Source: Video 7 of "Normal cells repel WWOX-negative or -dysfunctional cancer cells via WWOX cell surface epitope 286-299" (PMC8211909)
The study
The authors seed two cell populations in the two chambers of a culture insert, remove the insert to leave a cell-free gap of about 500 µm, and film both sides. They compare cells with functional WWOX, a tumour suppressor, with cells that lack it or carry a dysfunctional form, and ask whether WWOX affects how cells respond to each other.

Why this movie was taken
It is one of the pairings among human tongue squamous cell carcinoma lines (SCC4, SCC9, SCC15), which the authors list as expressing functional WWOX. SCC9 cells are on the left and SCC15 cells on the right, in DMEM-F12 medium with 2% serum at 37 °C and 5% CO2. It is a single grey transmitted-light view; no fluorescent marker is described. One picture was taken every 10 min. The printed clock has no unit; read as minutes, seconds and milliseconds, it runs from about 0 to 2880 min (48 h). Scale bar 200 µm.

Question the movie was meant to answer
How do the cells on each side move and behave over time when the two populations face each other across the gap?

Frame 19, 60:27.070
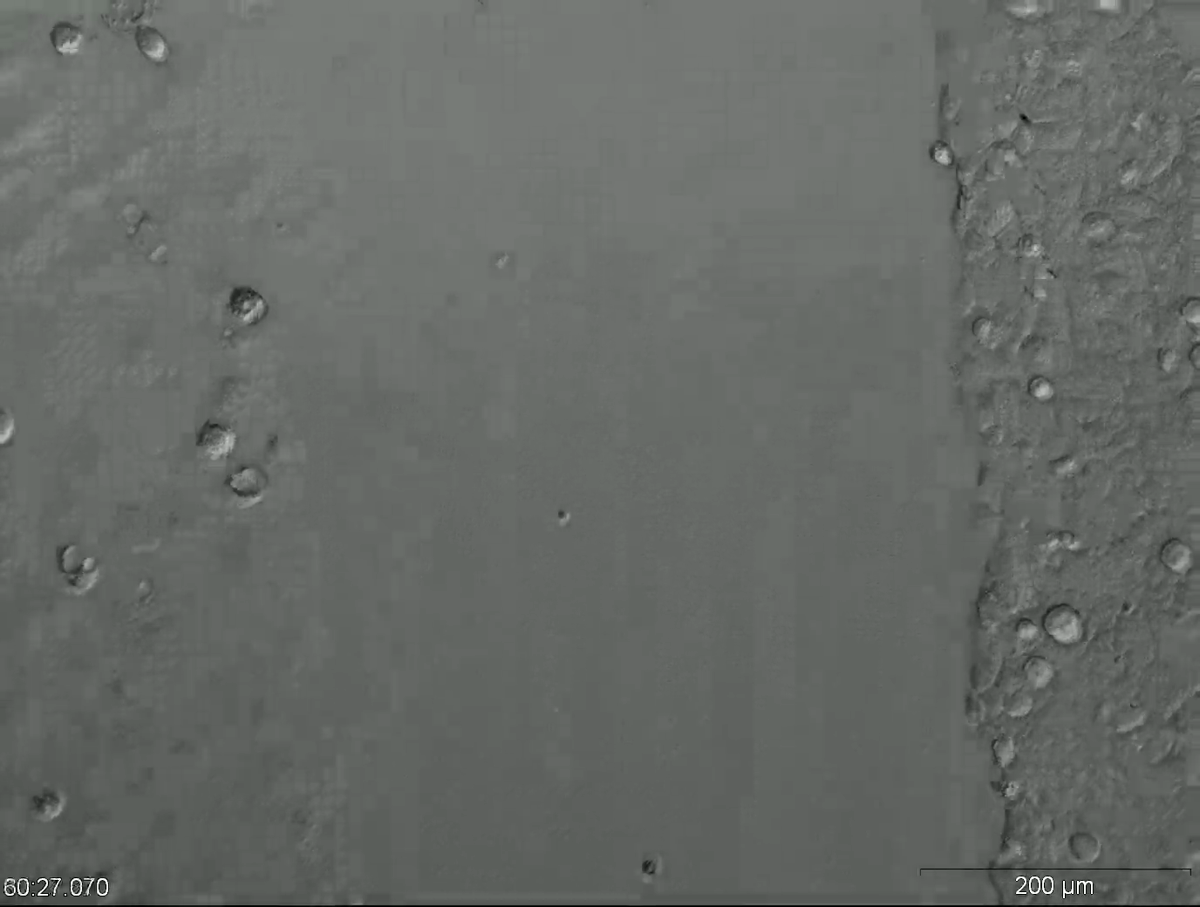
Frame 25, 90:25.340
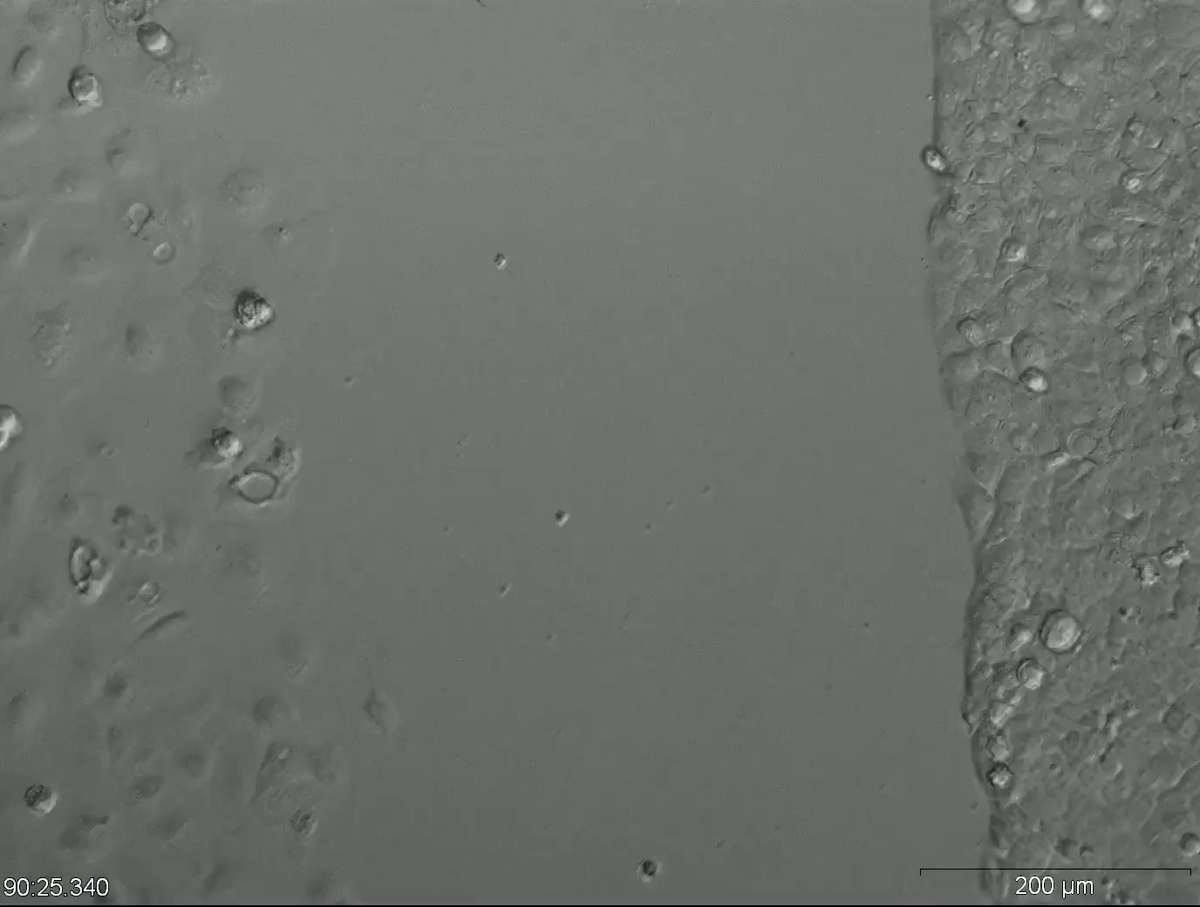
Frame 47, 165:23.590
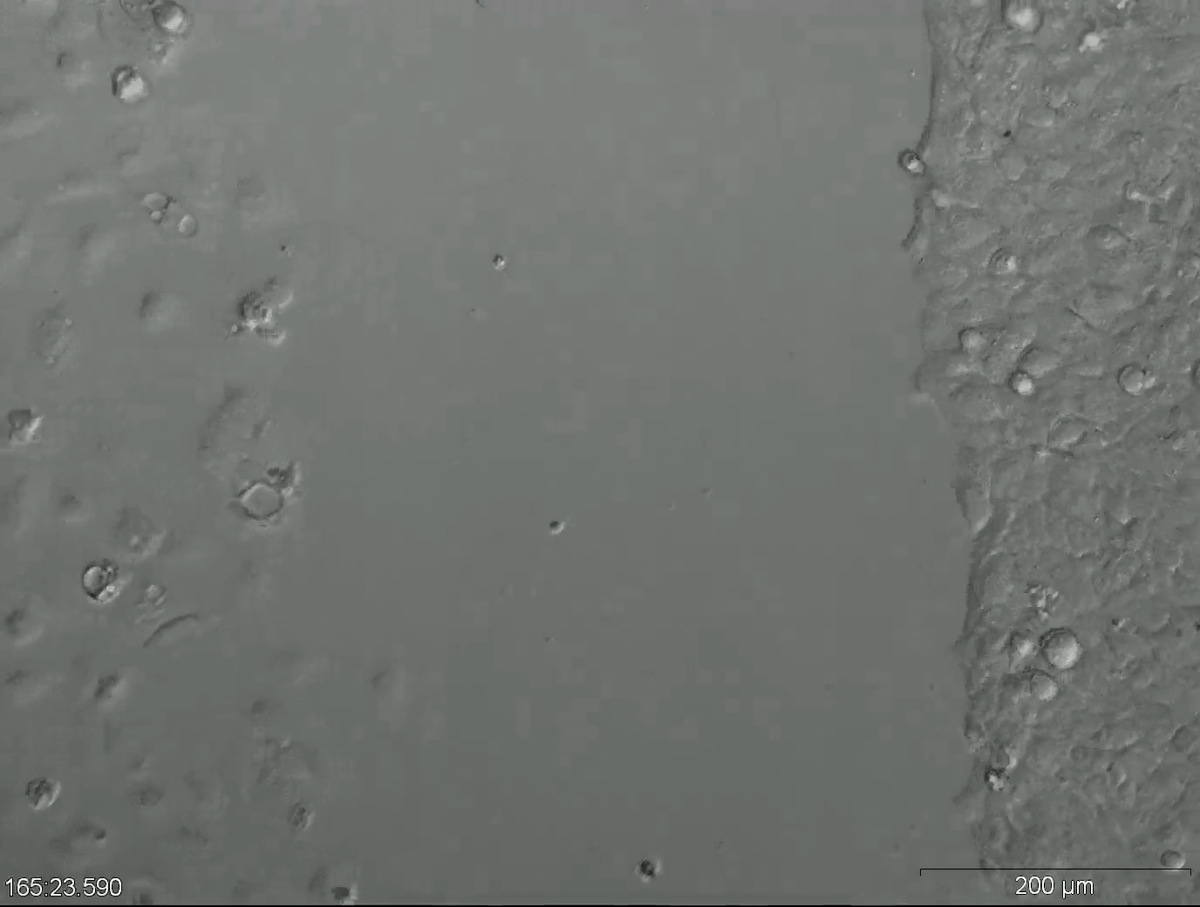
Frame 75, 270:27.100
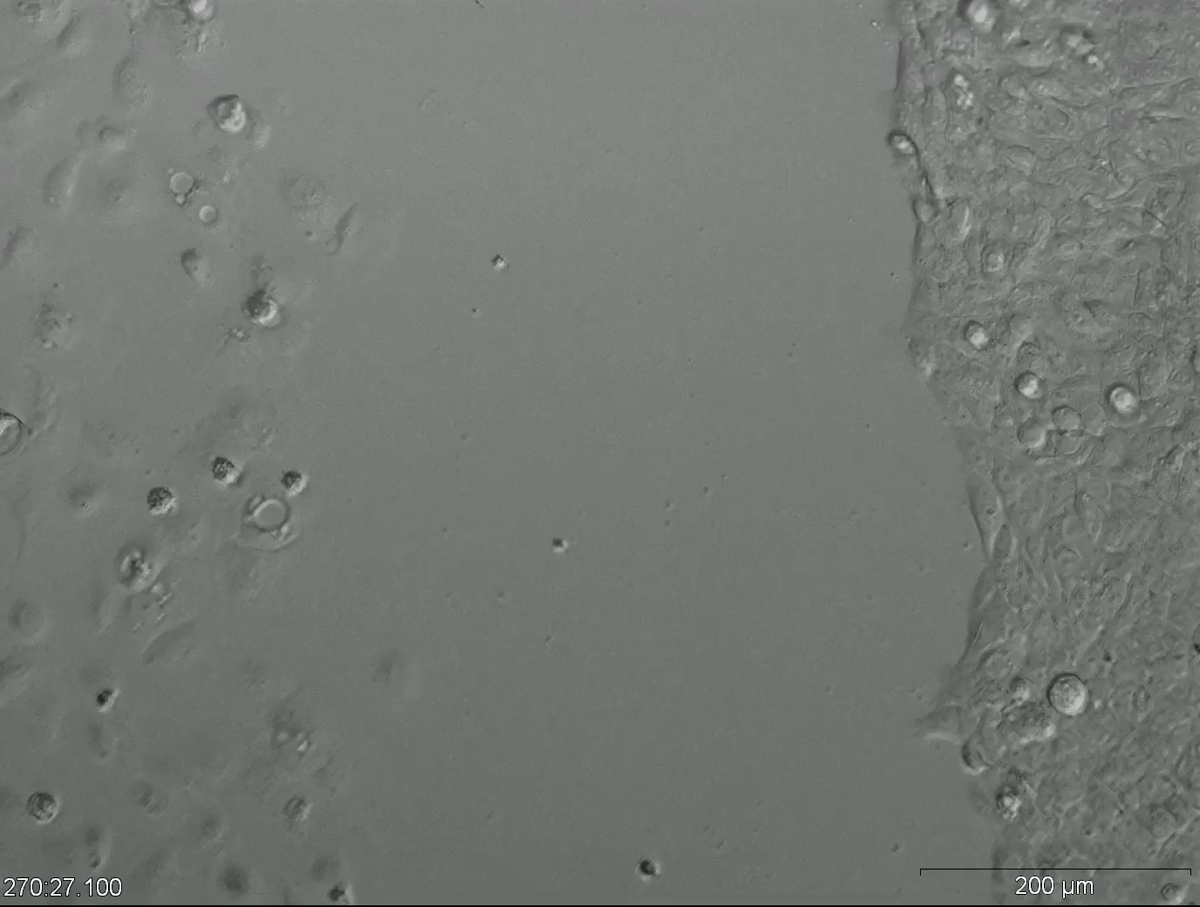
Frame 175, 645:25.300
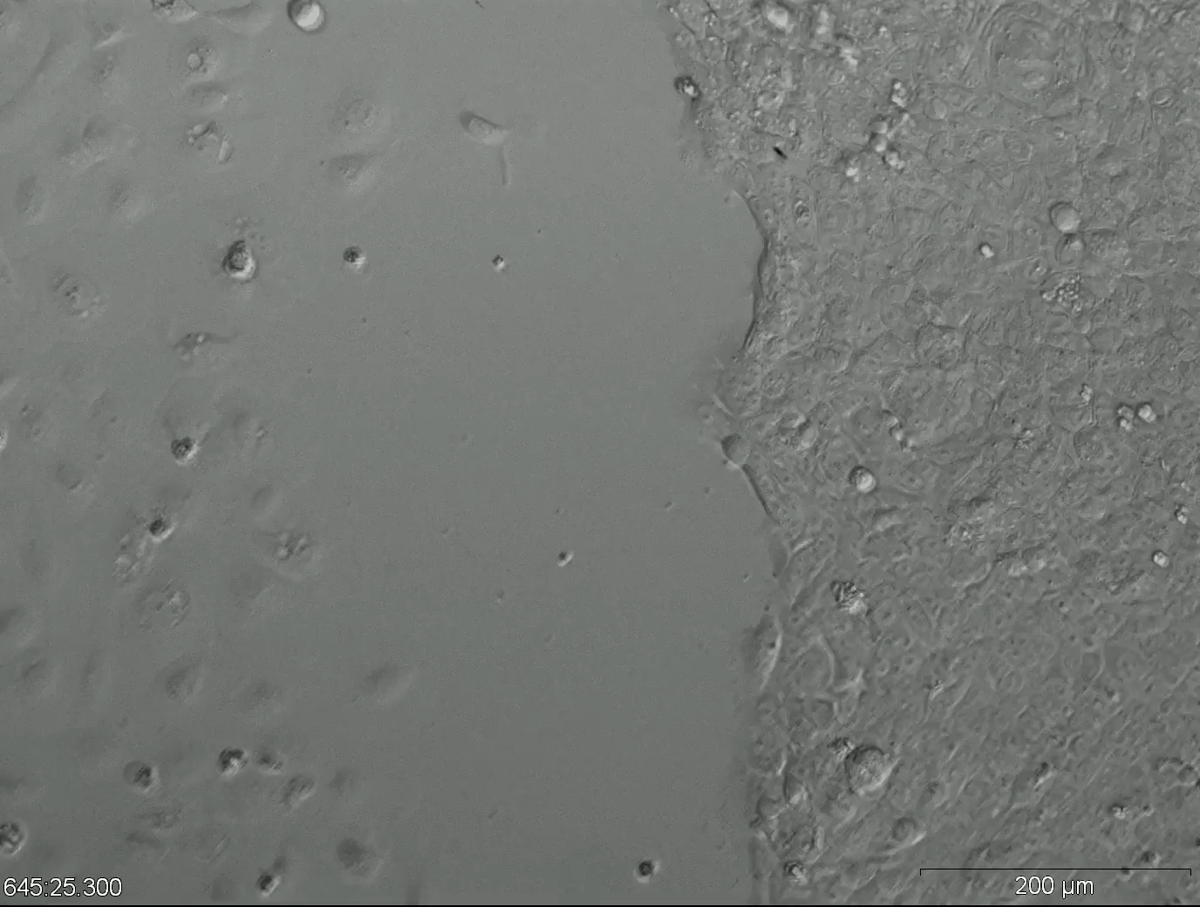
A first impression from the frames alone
SCC15 diverges along its own edge before it advances, then switches to outward flow. Seen: between about 270 and 480 min the round cell on the upper border slides roughly 50 µm up along the edge. Mid-sheet round cells and the largest round cell slide roughly 55-60 µm down it. Debris in the gap stays put, and motion in opposite directions excludes stage drift. From about 480-570 min the downward slide stops and gapward movement dominates, and the upper border cell comes back down by about 735 min. The notes recorded the largest cell sliding but not the opposite motion above it. Inference: the packed sheet first relieves stress tangentially, stretching the concave middle of the edge, and only later polarises toward the gap. This could explain why the middle stalls and then catches up. A few round cells are a thin sample, and loosely held cells may not report the flow of the layer.

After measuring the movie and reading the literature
Sideways sheet motion sweeps up before gap closure
In one movie, the middle and lower parts of a sheet of tongue cancer cells slid down along the edge before crossing the gap, and the zone of sliding moved up through the sheet several times faster than the cells themselves, for a reason the movie cannot show.

This is one event in one field, and its cause was not tested. No other SCC15 movie was available, and no force, polarity or nuclear signal exists.

The first reader saw round cells in the SCC15 sheet slide apart along the edge and then turn toward the gap. The early slide is real. Debris rules out stage drift, a synthetic shift was recovered at 36 of 36 sites, and 14 of 20 rows of tissue moved 47-73 µm down between 270 and 480 min. The flat layer moves with the round cells, as do 4 of 4 tracked cells in the sheet. Gapward flow of 30-40 µm/h then took over.

The opposite motion is much smaller. Only 24 of 165 grid points moved up, against 125 down. The single border cell rose 59 µm while going 93 µm into the gap, and the top three rows advanced 68-76 µm in the supposed tangential phase. This is a local fan, and "before it advances" holds only for the middle and lower sheet.

What the first reader missed is timing. The downward slide starts low and spreads up at about 110-160 µm/h, while cells within it move down at 24-30 µm/h at most. In 8 of 8 row pairs the upper row is later. The turn toward the gap also starts low. This fits the late middle of the edge, still sliding while the ends advanced.

The spread is not a clean wave. Peak times come in steps, and the upper deep rows move almost together. Stretch was modest in two of five segments, and two stayed stretched. Cell texture shows no clear elongation. The lowest quarter rotates steadily in one sense, up to 0.36 per h. I therefore put a pull or recruitment pulse at 45% and a swirl or streaming domain crossing the small view at 35%.

Backward-running waves of stretch and direction are known in wounded monolayers (PMC4109844, PMC5990758), and streaming without a wound is known in keratinocytes (PMC6131553). Left as new is only the orientation, mainly along the edge, seen once. The source paper says SCC15 migrates collectively and pushes SCC9; Supp. Fig. 5 plots tracks and edge lines at 0, 10 and 20 h and no sideways phase. Two other pairings showed no band, but their right-hand sheets hardly moved. Wide-field imaging of labelled SCC15, with and without SCC9, would decide.

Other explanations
1. A swirl or streaming domain crossing the view: about 35%. For: sustained positive curl low in the sheet, stepped timing, a view only about 650 µm high, and known streaming in keratinocyte sheets. Against: ordered stretch then shortening along the edge in the upper and middle rows. A wider field would decide; it is not available.
2. First reader's symmetric tangential stress relief: about 10%. For: the upper edge does lengthen (border cell to mid A, 193 to 377 px; mid A match as low as 0.37). Against: 24 of 165 points up versus 125 down; low segments end shorter; sequential onset.
3. Drift, focus or swapped cells: under 3%.
4. A response to SCC9: cannot be tested here; about 7% with other causes, including fluid or seeding gradients.

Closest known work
Nearest, PMC4109844 (passages opened): in wounded monolayers, waves of acceleration and stretch travel backward from the edge, followed about an hour later by a wave of directionality (edge-normal over edge-parallel velocity). Same: a switch from parallel to gapward motion that travels. Differs: edge to interior, averaged along the edge, mean parallel velocity about zero, induced by HGF/SF. Left as new: only that in one SCC15 field the sequence ran mainly along the edge with a net parallel flow.
PMC5990758 (passages opened): velocity waves run opposite to cell motion, with a pull-and-delay model. Differs: along the migration axis, about 10 µm/min against about 2 here, repeated.
PMC6131553 (passages opened): serum restart sets whole HaCaT sheets streaming together without a wound, to about 37 µm/h. Same speed range and supports the streaming rival; no travelling band in the passages read.
PMC7235313 (abstract only): model of a polarisation wave from the edge inward. PMC7075903 (abstract only): swirl-like correlations in confluent monolayers.

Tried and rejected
Symmetric divergence: rejected (24 of 165 points up, 125 down). Round cells slipping over the layer: rejected. Stage drift: rejected. Recurrence: not claimed; the 555 min window has a weak upward lag (105 min, 87% of pairs) but includes the tail of the first band, and the other late windows scatter around zero. Elongated cell texture: came out negative or unclear. My earlier statement that curl has no consistent sign was wrong: it is steadily positive in the lowest quarter for frames 75-147, so the swirl rival was raised. First flow run returned nothing and was repeated on a coarser grid. Other movies: no band, but weak controls. Peer review file unread, no calls left.

